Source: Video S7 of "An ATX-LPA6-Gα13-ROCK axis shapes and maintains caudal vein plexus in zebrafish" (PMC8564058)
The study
The authors ask whether autotaxin (ATX), a secreted enzyme that makes the lipid lysophosphatidic acid (LPA), and signalling downstream of LPA play a part in the caudal vein plexus (CVP), a network of interconnected veins in the embryo's tail. They use mutants and drugs, including an ATX inhibitor dissolved in DMSO.

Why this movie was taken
It is the solvent control for the inhibitor experiment. A wild-type Tg(fli1:EGFP) embryo was given DMSO only at 36 h post fertilization, when the plexus had already formed. EGFP labels endothelial cells, shown here in white. Single panel, lateral view, projection of a confocal z stack of the anaesthetised, agarose-embedded embryo; one image every 30 min for 6 h. From dorsal to ventral the paper names the dorsal longitudinal anastomotic vessel, intersegmental vessels, caudal aorta and CVP. Dark gaps within the CVP are 'columns', areas free of endothelial cells. No clock or scale bar is printed.

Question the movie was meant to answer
What happens to the plexus vessels and the columns between them over these hours without the inhibitor?

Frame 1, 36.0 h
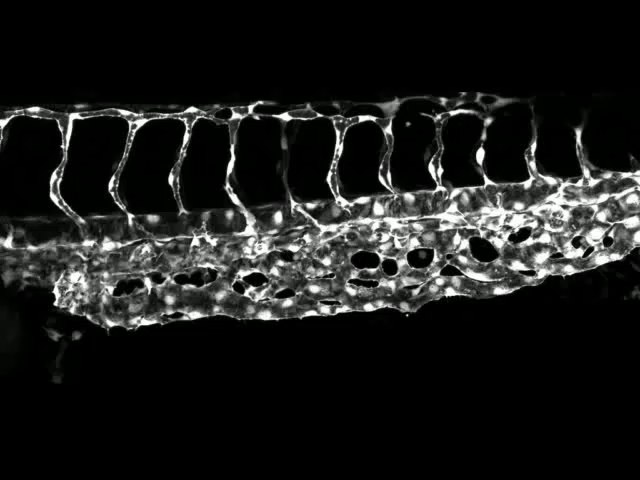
Endothelial cells here have built the circulation of the tail. Blood runs tailward in the caudal aorta and returns headward through the CVP; intersegmental vessels climb between the somites to the dorsal longitudinal anastomotic vessel. In earlier work, the plexus forms from about a day of development, when cells sprout ventrally from the caudal vein and fuse into loops. The columns are the tissue left between those loops, probably holding unlabelled stromal cells. The plexus later houses blood stem cells and is remodelled toward fewer channels.

At 36 h the network is already built: EGFP-labelled endothelium forms broad, interconnected veins around many separate columns, from slits to large ovals. The ventral margin is a nearly continuous endothelial border with only a few tiny spikes, so ventral sprouting appears largely over. Toward the tail tip the dorsal vessel is faint or incomplete, as expected of younger segments. The bright round bodies are probably mostly endothelial nuclei and cell bodies, with perhaps some fli1-positive blood cells. Flow itself is not visible.

The inhibitor experiment asks whether a finished plexus still needs ATX–LPA signalling. This DMSO embryo sets the baseline: columns could persist, enlarge or merge as vessels regress, split as new bridges form, or close as neighbouring veins fuse.

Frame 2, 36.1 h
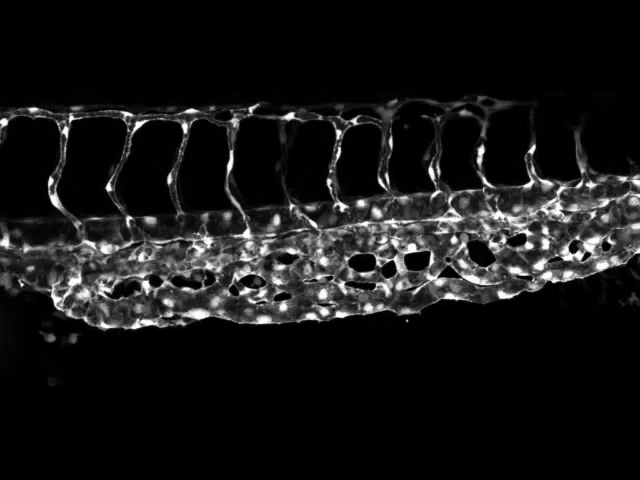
The plexus keeps its layout over this first step. Nearly every column can be matched one for one, including the large oval and the cluster of small gaps toward the tail tip, and no vein has clearly regressed or formed a new bridge. Endothelial walls do make small adjustments around them. One mid-plexus column becomes more angular and loses the faint EGFP-positive body that lay in it, while similar faint bodies appear in the second and third anterior columns, so single cells probably come and go here. A column just anterior to the large ones shows more clearly, and some ventral slits narrow slightly. Cells probably shift their edges and junctions while the vessel connections stay intact, though a single step cannot separate a trend from fluctuation. The lower overall EGFP signal should not be read as cell loss.

In one posterior intersegmental vessel, a rounded endothelial body now looks elongated and two-lobed, possibly a division, but a change in shape or overlap fits too. If the stated 30 min sampling holds, this step probably spans more than its label implies.

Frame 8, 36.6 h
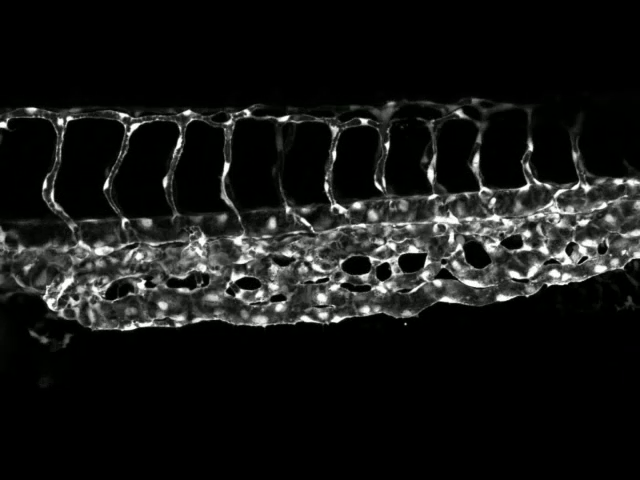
The plexus again keeps its connections while its walls keep adjusting: almost every column can be matched, and no clear vessel loss or new vein-sized bridge appears. Several columns do become smaller or narrower, including a small one in the anterior plexus, a dorsal one at mid-length, and one of the tail-tip cluster. The large oval and its neighbours change little. The third anterior column loses the faint EGFP-positive body that had appeared in it and becomes a smooth oval, while thin EGFP-positive strands now cross the most anterior column and the posterior end of the second. These strands are too thin for a perfused vessel and are probably endothelial processes. Endothelial cells are probably spreading or shifting over the stroma, but changes in vessel calibre or tissue tilt could also narrow a column.

The two-lobed body in the posterior intersegmental vessel now looks like one elongated cell, with no clearly separated daughters, which weakens the division reading. Below it, a compact EGFP-bright body appears over the caudal aorta where a thin strand lay; this may be a repositioned endothelial cell, but its identity is uncertain.

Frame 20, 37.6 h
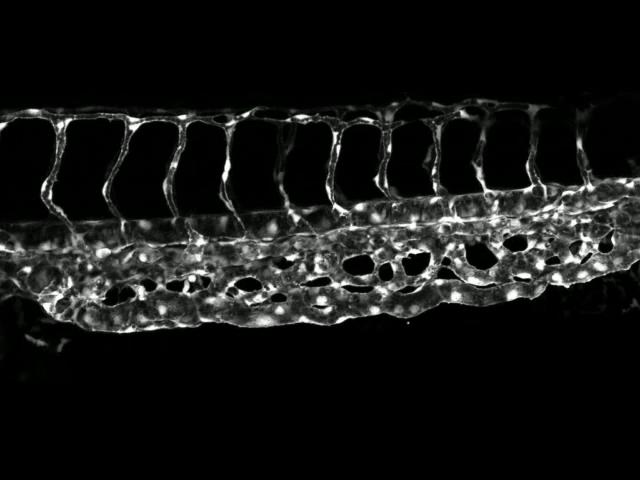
The plexus keeps its main channels, but the endothelium bordering the columns is now more mobile. Most columns widen, including the most anterior one, the mid-plexus columns and the rearmost tail-tip one, and the summed column area grows by roughly a fifth. The mid-length dorsal column barely changes. The large oval broadens and becomes angular as EGFP-positive cell material along its dorsal border rearranges, and the slit ventral to it lengthens. No column has clearly merged with another. The strand across the most anterior column persists, and a bright elongated cell now lies across the second. It could be an endothelial cell starting to bridge the gap or a fli1-positive blood cell passing over it.

Beneath one posterior intersegmental vessel a new thin EGFP-positive strand crosses the caudal aorta, beside the older strand of its anterior neighbour. At mid-length a small EGFP-bright nub sits on the dorsal plexus border, facing the base of an intersegmental vessel. Secondary sprouts rise from the vein from about 30–32 h in the trunk (PMC6737902), so both may be venous links, but overlap in depth is possible. Dorsally, the second-last intersegmental vessel extends a fine process tailward. The elongated intersegmental cell shifts ventrally without separating into daughters, which favours migration over division.

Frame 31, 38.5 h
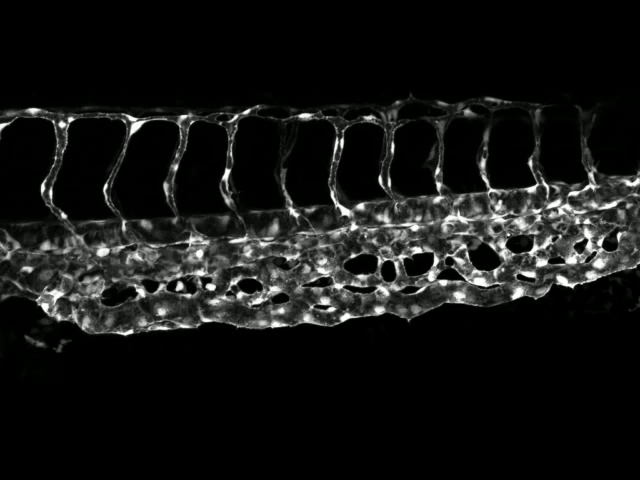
The plexus keeps its main venous channels, while mobile EGFP-positive cells keep changing how individual columns are bordered. In the most anterior column the thin strand is largely gone, leaving a more continuous gap, so it made no lasting bridge. In the second, rounded bodies replace the elongated cell, and a thicker EGFP-positive wall now sets off the posterior end. This wall is the best candidate so far for a real division of a column, though overlap in depth could mimic it.

Toward the tail tip, several columns widen modestly, including the rearmost, as their endothelial borders probably shift. The large oval becomes smoother, whereas EGFP signal partly covers the mid-length dorsal column, so the columns are not changing in one direction.

At mid-length, a bright wedge on the dorsal plexus border has grown and lies opposite the base of an intersegmental vessel, separated from it by a narrow gap. A venous sprout approaching the vessel would look like this. Strands still cross the caudal aorta further back. Dorsally, a fine EGFP-positive thread now spans the two rearmost intersegmental vessels, so the anastomotic vessel is extending tailward. The posterior intersegmental vessel holds two separate bodies, either daughters of a division or a second cell moving in.

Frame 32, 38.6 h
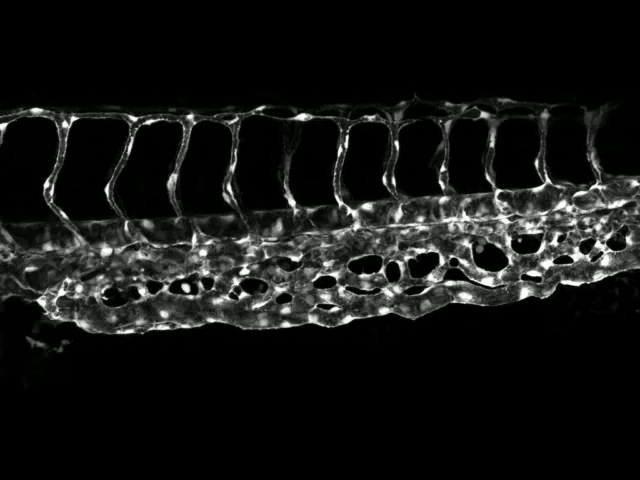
An intersegmental vessel at mid-length appears to join the plexus: the bright wedge on the dorsal plexus border and the vessel's base, separate until now, form one continuous EGFP-bright link across the caudal aorta. This is how a secondary sprout from the vein would connect to an intersegmental vessel, though flow through it is not visible.

Columns also open further as the endothelium around them draws back. A mid-length slit opens into an oval, and the column behind the large oval and a small ventral one toward the tail tip widen. Ventral to the large oval, the triangular column and the thin slit behind it become confluent, forming one long slit that sets off the ventralmost vein. In other embryos such fusion of gaps splits dorsal from ventral vein between 36 and 42 h (PMC6026200). Neighbouring columns change unequally, so local border shifts are likelier than uniform stretch.

Round, faint EGFP-positive bodies lie inside the large oval, and a compact spot in the column behind; they look like single cells, perhaps fli1-positive blood cells or rounded endothelial cells. The most anterior column is pinched toward its posterior end but not fully divided.

Below one posterior intersegmental vessel the strand crossing the aorta is gone; the curved one just anterior persists and brightens.

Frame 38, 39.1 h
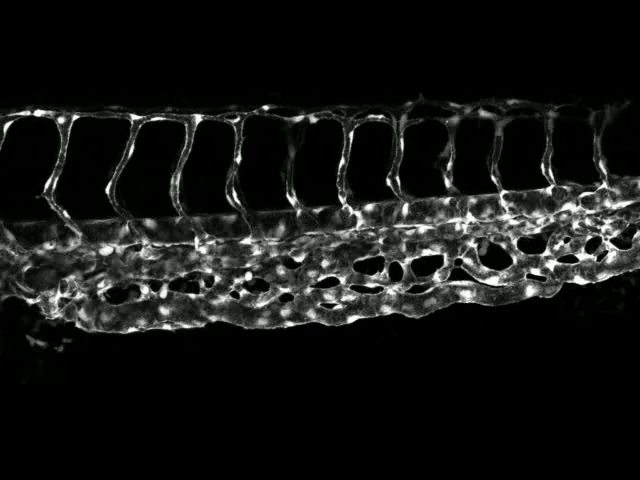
The plexus keeps its venous channels and most columns, while the cells lying inside the columns prove mostly short-lived. The bright body in the second anterior column is gone, but the wall that sets off the column's posterior end stays, so that division has now outlasted the cells beside it. The wall toward its small anterior neighbour thins. In the most anterior column the pinch opens, leaving a faint mass at the posterior end. The compact spot behind the large oval also disappears, whereas the round bodies in the oval persist, now closer to its border. Such turnover fits passing blood cells or briefly detached cells better than vessel sprouting, but identity remains unproven.

The column behind the oval extends dorsally as its endothelial border shifts, while the long slit ventral to the oval thins without closing, and several other columns shrink a little, so remodelling is local and two-way.

The new link between the mid-length intersegmental vessel and the plexus persists and thickens. In one posterior intersegmental vessel, the hollow stretch between the walls reaches further dorsally, probably because its lumen is extending or a cell has moved. The curved strand over the caudal aorta persists.

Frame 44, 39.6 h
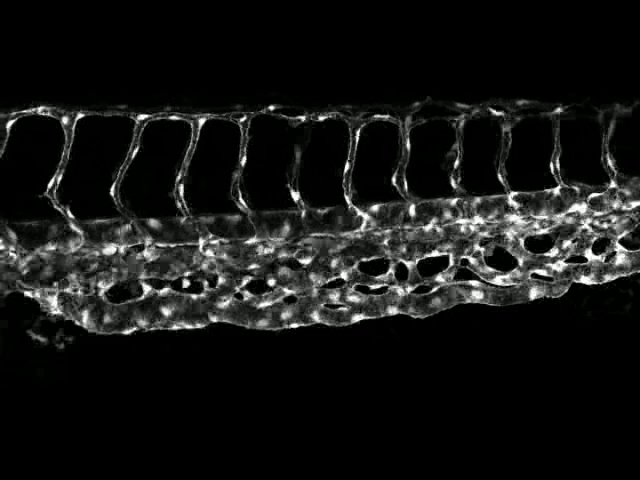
The plexus still holds its channel layout, and its columns change little in sum. The mid-length dorsal column is only partly narrowed, with a dark gap still open, and the column just posterior and ventral to it narrows toward a slit. One tiny gap near the tail tip can no longer be seen, but compression blurs the fine detail in this frame, so closure is unproven.

Round, bright EGFP-positive bodies appear in the second anterior column and at the posterior edge of the third. Neither carries a sprout-like extension, so they are probably fli1-positive blood cells or rounded endothelial cells. The wall between the second column and its small anterior neighbour has thinned further, so the two columns are close to merging.

The column behind the large oval loses its dorsal extension and becomes a compact oval, so that extension was a reversible border shift. The round bodies in the large oval shrink to a faint mass against its dorsal-anterior border, which suggests they were leaving or being reabsorbed into the wall. The most anterior column is now a clear oval inside a well-defined endothelial rim, further evidence against bridging there. The mid-length link across the caudal aorta persists.

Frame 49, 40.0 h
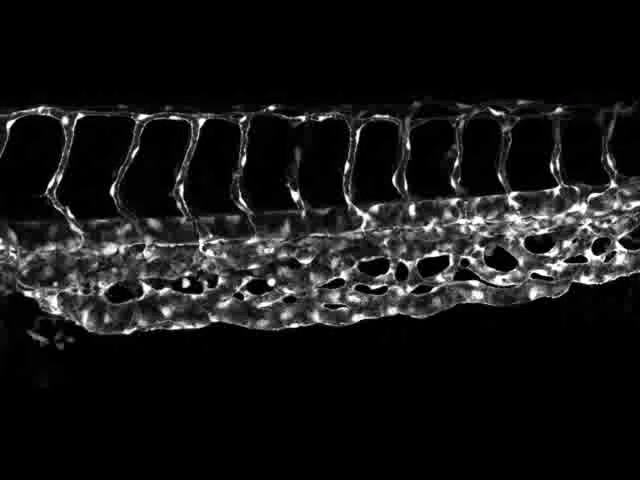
The plexus does not visibly change over this interval: every column, venous channel and intersegmental vessel matches, and the round EGFP-positive bodies in the second and third anterior columns, which elsewhere come and go within a step, sit exactly where they were. Mobile cells and fixed vessels being equally still, this is most likely one time point held on screen, with its compression refreshed at the end. It therefore says nothing about how long the bodies stay or whether the recent narrowing will last.

The refreshed view shows the mid-length dorsal column still partly open, with a curved, bright cell along its dorsal border. The body at the edge of the third anterior column looks rounder and sharper, which is a gain in image detail, not a cell change. The faint mass in the large oval stays at its wall.

One mid-length intersegmental vessel looks fainter dorsally, but compression erases dim walls here, so this is not evidence of regression.

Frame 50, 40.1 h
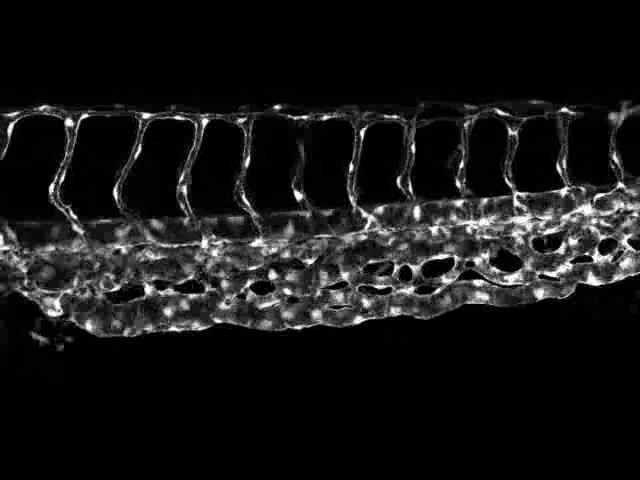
The plexus keeps its main veins, while the single cells lodged at several columns move on or change shape. The compact EGFP-positive body at the edge of the third anterior column is gone, leaving a clean oval, and the body in the second column has also cleared. This again favours passing blood cells or briefly rounded endothelial cells over sprouts. The thin wall between the second column and its small anterior neighbour is clearer again, so their near-merger has partly reversed. The most anterior column flattens. Near mid-plexus, an oblique EGFP-positive strand or cell now crosses the most anterior of the large columns, a possible bridge, though earlier strands did not last.

The faint mass in the large oval has largely disappeared from its dorsal-anterior corner. The column behind it regains a dorsal-posterior extension, so that border is shifting back and forth. The mid-length dorsal column dims slightly more but is not closed.

Beneath one posterior intersegmental vessel, an EGFP-positive strand now reaches further across the caudal aorta, possibly a secondary sprout or an endothelial cell changing shape. The mid-length intersegmental vessel is again traceable dorsally, confirming that its earlier faintness was not regression.

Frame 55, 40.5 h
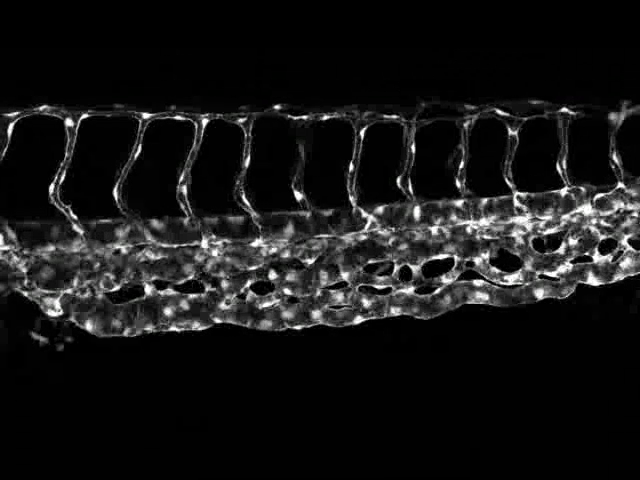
The plexus shows no visible change over this interval: every vein, column and intersegmental vessel matches, and even the EGFP-positive bodies and strands, which in earlier steps came and went, sit exactly where they were. The thin wall still separates the second anterior column from its small anterior neighbour, the oblique strand still crosses one large mid-plexus column, the mid-length dorsal column stays partly veiled, and the strand over the caudal aorta is unchanged.

Because mobile cells and fixed vessels are equally still, this is most likely the same 30 min time point held on screen rather than a real pause in endothelial movement. The persistence of the wall and the oblique strand therefore adds no support for stable bridges, and the veiled column is no closer to closure. The wild-type baseline stands as before: the venous channels are maintained while the column borders shift locally and in both directions.

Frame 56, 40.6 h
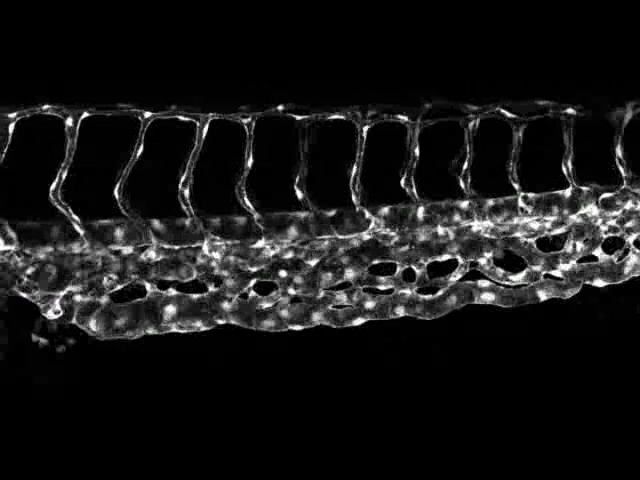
The plexus starts to change again while keeping its venous channels, which supports reading the last interval as a held image. The wall between the second anterior column and its small anterior neighbour has thinned or withdrawn, leaving one long, notched gap, so these two columns are merging reversibly. Merging and splitting of such gaps has been seen to reverse in other embryos (PMC10706262). The most anterior column, flattened earlier, opens again.

Near mid-plexus, the oblique strand across one large column is gone, leaving a clear oval, so it too was probably a transient contact rather than a lasting bridge. The mid-length dorsal column is at its narrowest so far, though not closed. In the large oval, faint EGFP-positive material remains or returns at the dorsal-anterior corner. One tail-tip column clearly widens.

Beneath the posterior intersegmental vessels, the strands over the caudal aorta persist, but the rearmost vessel's base is less bright, probably because an endothelial cell body moved. All vessels shift tailward, but the posterior ones shift more than the anterior ones, so this includes slight lengthening of the tail as well as drift.

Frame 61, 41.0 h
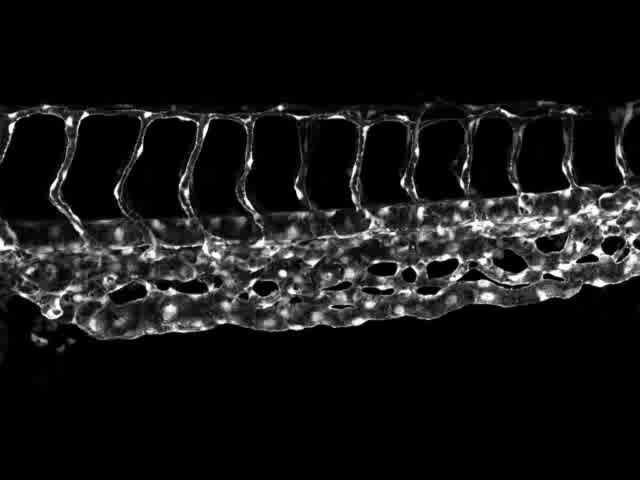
The plexus does not visibly remodel over this interval: every vein, column and EGFP-positive body holds its place, and only fine detail sharpens, all at once at the end. This is most likely one time point held on screen with its compression refreshed, so it says nothing about how long any cell contact lasts.

The clearer view does help with anatomy. In the anterior tail, the thin walls of the second complete intersegmental vessel can now be followed across the caudal aorta to an EGFP-bright cell at the dorsal border of the plexus. This could be a venous connection, as secondary sprouts make in other zebrafish embryos, but a vessel passing over the aorta at another depth would look the same.

Tiny gaps beside the second and third anterior columns also stand out better. Compression can therefore hide small columns, which further weakens the apparent loss of a tiny tail-tip gap noted at 39.6 h.

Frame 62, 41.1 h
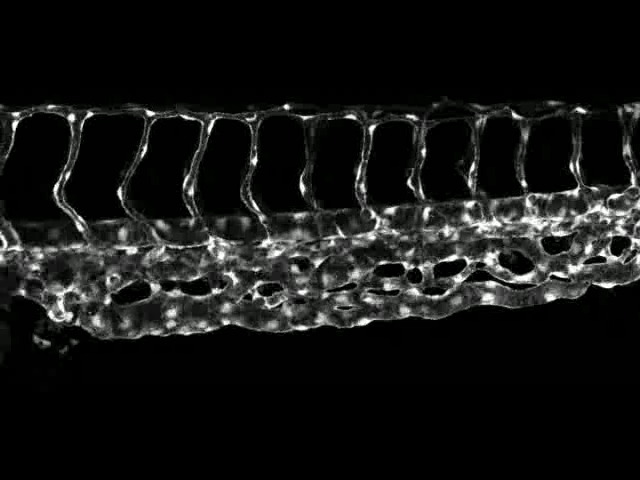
The plexus keeps its veins through another round of local border changes. The clearest is at the third anterior column, where a curved, EGFP-bright cell now loops along the ventral edge and encroaches on a gap that was open a step ago. It could be an endothelial cell beginning to spread across, but bodies lodged here earlier left again, so closure cannot be inferred. The mid-length dorsal column, which had narrowed over the preceding steps, opens again to a distinct dark gap, which favours reversible cover over permanent fusion of the neighbouring veins.

Toward the tail tip, the large oval keeps its outline, the column behind it widens a little, and the long slit ventral to the oval becomes broader, so the ventralmost vein is set off more clearly. A small ventral slit nearby thins as its dorsal border shifts.

Beneath one posterior intersegmental vessel, the looped EGFP-positive strand over the caudal aorta loses definition ventrally while its dorsal arch stays. An endothelial cell changing shape or withdrawing fits this better than a secondary sprout advancing. The tailward shift grows toward the tail tip, so it again includes some lengthening of the tail, not drift alone.

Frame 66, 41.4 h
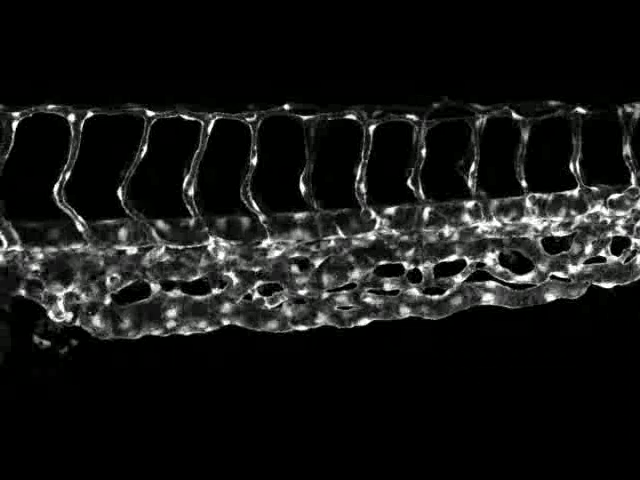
The plexus shows no visible change over this interval: every vein, column and intersegmental vessel keeps its outline, and the mobile EGFP-positive cells are as still as the fixed vessels. As in earlier still stretches, this is most likely one 30 min time point held on screen, so it says nothing about how long the new cell contacts last.

The curved cell at the third anterior column still covers the column's ventral-posterior part. Its bright edge surrounds a dimmer, EGFP-positive interior, which fits a thin endothelial sheet spreading over the stroma, but a small fold of vessel wall or a rounded cell overlapping in depth could look the same. The reopened gap in the mid-length dorsal column also remains, with a compact EGFP-positive body at its ventral border. Whether the first column closes or the second stays open can only be judged from the next real time point.

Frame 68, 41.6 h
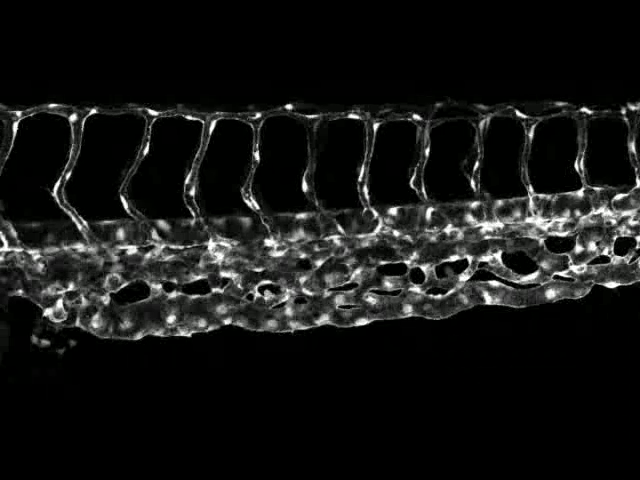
The plexus keeps its main veins as this new time point shows another round of local cell movement. At the third anterior column, the curved cell seen earlier no longer spreads as a sheet from the ventral edge. A rounded EGFP-positive body now sits in the gap, leaving only a dark arch above it, so the column is more occupied but not closed. The wall between the second column and its small anterior neighbour reforms, so these two gaps keep merging and separating. Round bodies now lie inside a previously clear column anterior to the large oval. Blood cells or rounded endothelial cells remain likelier than sprouts. The large oval, by contrast, loses most of its faint internal mass, the long slit ventral to it is wider than before, and the mid-length dorsal gap stays open, favouring reversible cover.

Under the posterior intersegmental vessel that had the looped strand, a straight EGFP-positive strand now runs from its base across the caudal aorta to the dorsal plexus. The last reading of withdrawal therefore looks premature: a secondary sprout or venous link is plausible again, though overlap in depth is not excluded.

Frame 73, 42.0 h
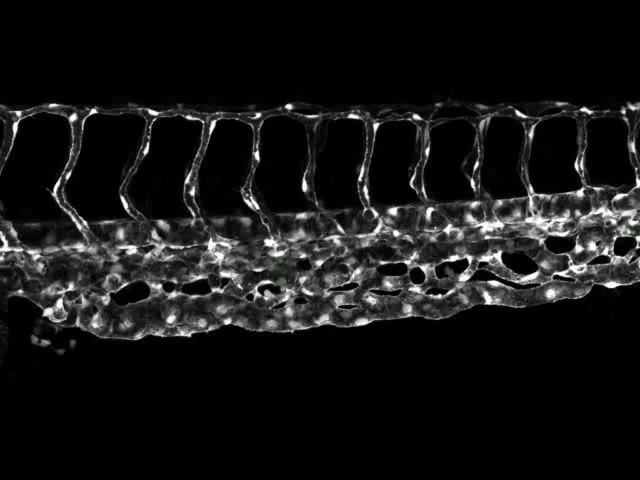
The plexus shows no visible change over this closing interval. Veins, columns and even the normally mobile EGFP-positive cells hold their places, and only fine detail sharpens at the end. This is most likely the last time point held on screen, so the fate of the body in the third anterior column stays open. The clearer view shows thin walls running obliquely from a mid-length intersegmental vessel across the caudal aorta to the dorsal plexus, along the route a bright strand took at 36.0 h. That could be a venous link, or overlap in depth.

Across the six hours, this DMSO embryo keeps its main venous channels and most of its columns, and the summed column area ends some 40–50% larger than soon after the start. The mid-length dorsal column ends about as open as it began. Two columns under the large oval have fused into a long slit, an anterior one is divided, and single cells, perhaps blood cells, come and go. Without the inhibitor, then, the formed plexus is maintained and its columns mostly enlarge, without widespread closure or vessel loss. Widespread fusion or regression under ATX inhibition would stand out against this baseline, although it is only one embryo.

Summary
Endothelial cells of the caudal vein plexus line interconnected venous channels that return blood from the tail, around columns of EGFP-negative tissue. At 36.0 h the network was already built, with a largely smooth ventral border. The movie holds 13 images, each after the first shown for six frames, so still stretches such as 39.6–40.0 h are held images and each image's true time may be up to 0.4 h after its first label. Over six hours the main veins persisted while column borders shifted. Columns narrowed slightly at 36.6 h, then mostly widened to a peak at 38.6 h; their summed area ended 40–50% above that at 36.1 h, while the tail lengthened by only about 8%. At 38.6 h two gaps below the large oval fused into a long slit, and a mid-length intersegmental vessel joined the dorsal plexus. The dorsal anastomotic vessel extended to the last vessels by about 38.5 h. Round EGFP-positive cells came and went in the columns. Flow and molecular signals were not seen.

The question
Without inhibitor, the formed plexus keeps its main veins and most columns, and the columns on balance grow. The 36.0, 38.6, 40.0, 41.0 and 42.0 h frames show this best: the large ovals and slits toward the tail tip can be followed throughout, allowing for tissue shift. Single columns change both ways: the third anterior one ends half occupied by a cell, the mid-length dorsal one ends as open as it began. Growth, reshaping and merging of such gaps is usual in untreated embryos (PMC10706262). In the study's companion inhibitor movie, measured the same way, column area instead falls by about 40–70%, depending on threshold. The answer is clear for overall architecture, but only partial for small columns and bridges, because projection and compression can hide them. One embryo per condition cannot show variation.

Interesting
1. Columns under the large oval fuse into a long slit from 38.6 h that sets off the ventralmost vein. Elsewhere, fusion of gaps splits dorsal from ventral vein at 36–42 h (PMC6026200). The fusion is fairly certain, the meaning a guess. Following it to 48 h with flow imaging would show whether a ventral vein forms, and whether ATX inhibition stops it.

2. Contacts across columns differ in lifetime. Strands in the most anterior and one mid-plexus column vanish, the wall between two anterior columns thins and reforms, but the wall cutting off the posterior end of the second column lasts from 38.5 to 42.0 h. Round cells come and go meanwhile. Confidence is moderate, since overlap in depth could mimic contact. Imaging every 1–2 min with VE-cadherin, cd41 and mpeg1 reporters would separate junctions from passing blood cells.

3. The mid-length intersegmental vessel that gains a thick link to the plexus at 38.6 h probably becomes venous; in the vessel just anterior, a cell from the base moves up into the vessel. In trunk vessels, venous flow draws endothelial cells upstream after such a connection (PMC6294260). The link is fairly certain, its venous nature is not. An arterial–venous double reporter with flow imaging would test it.

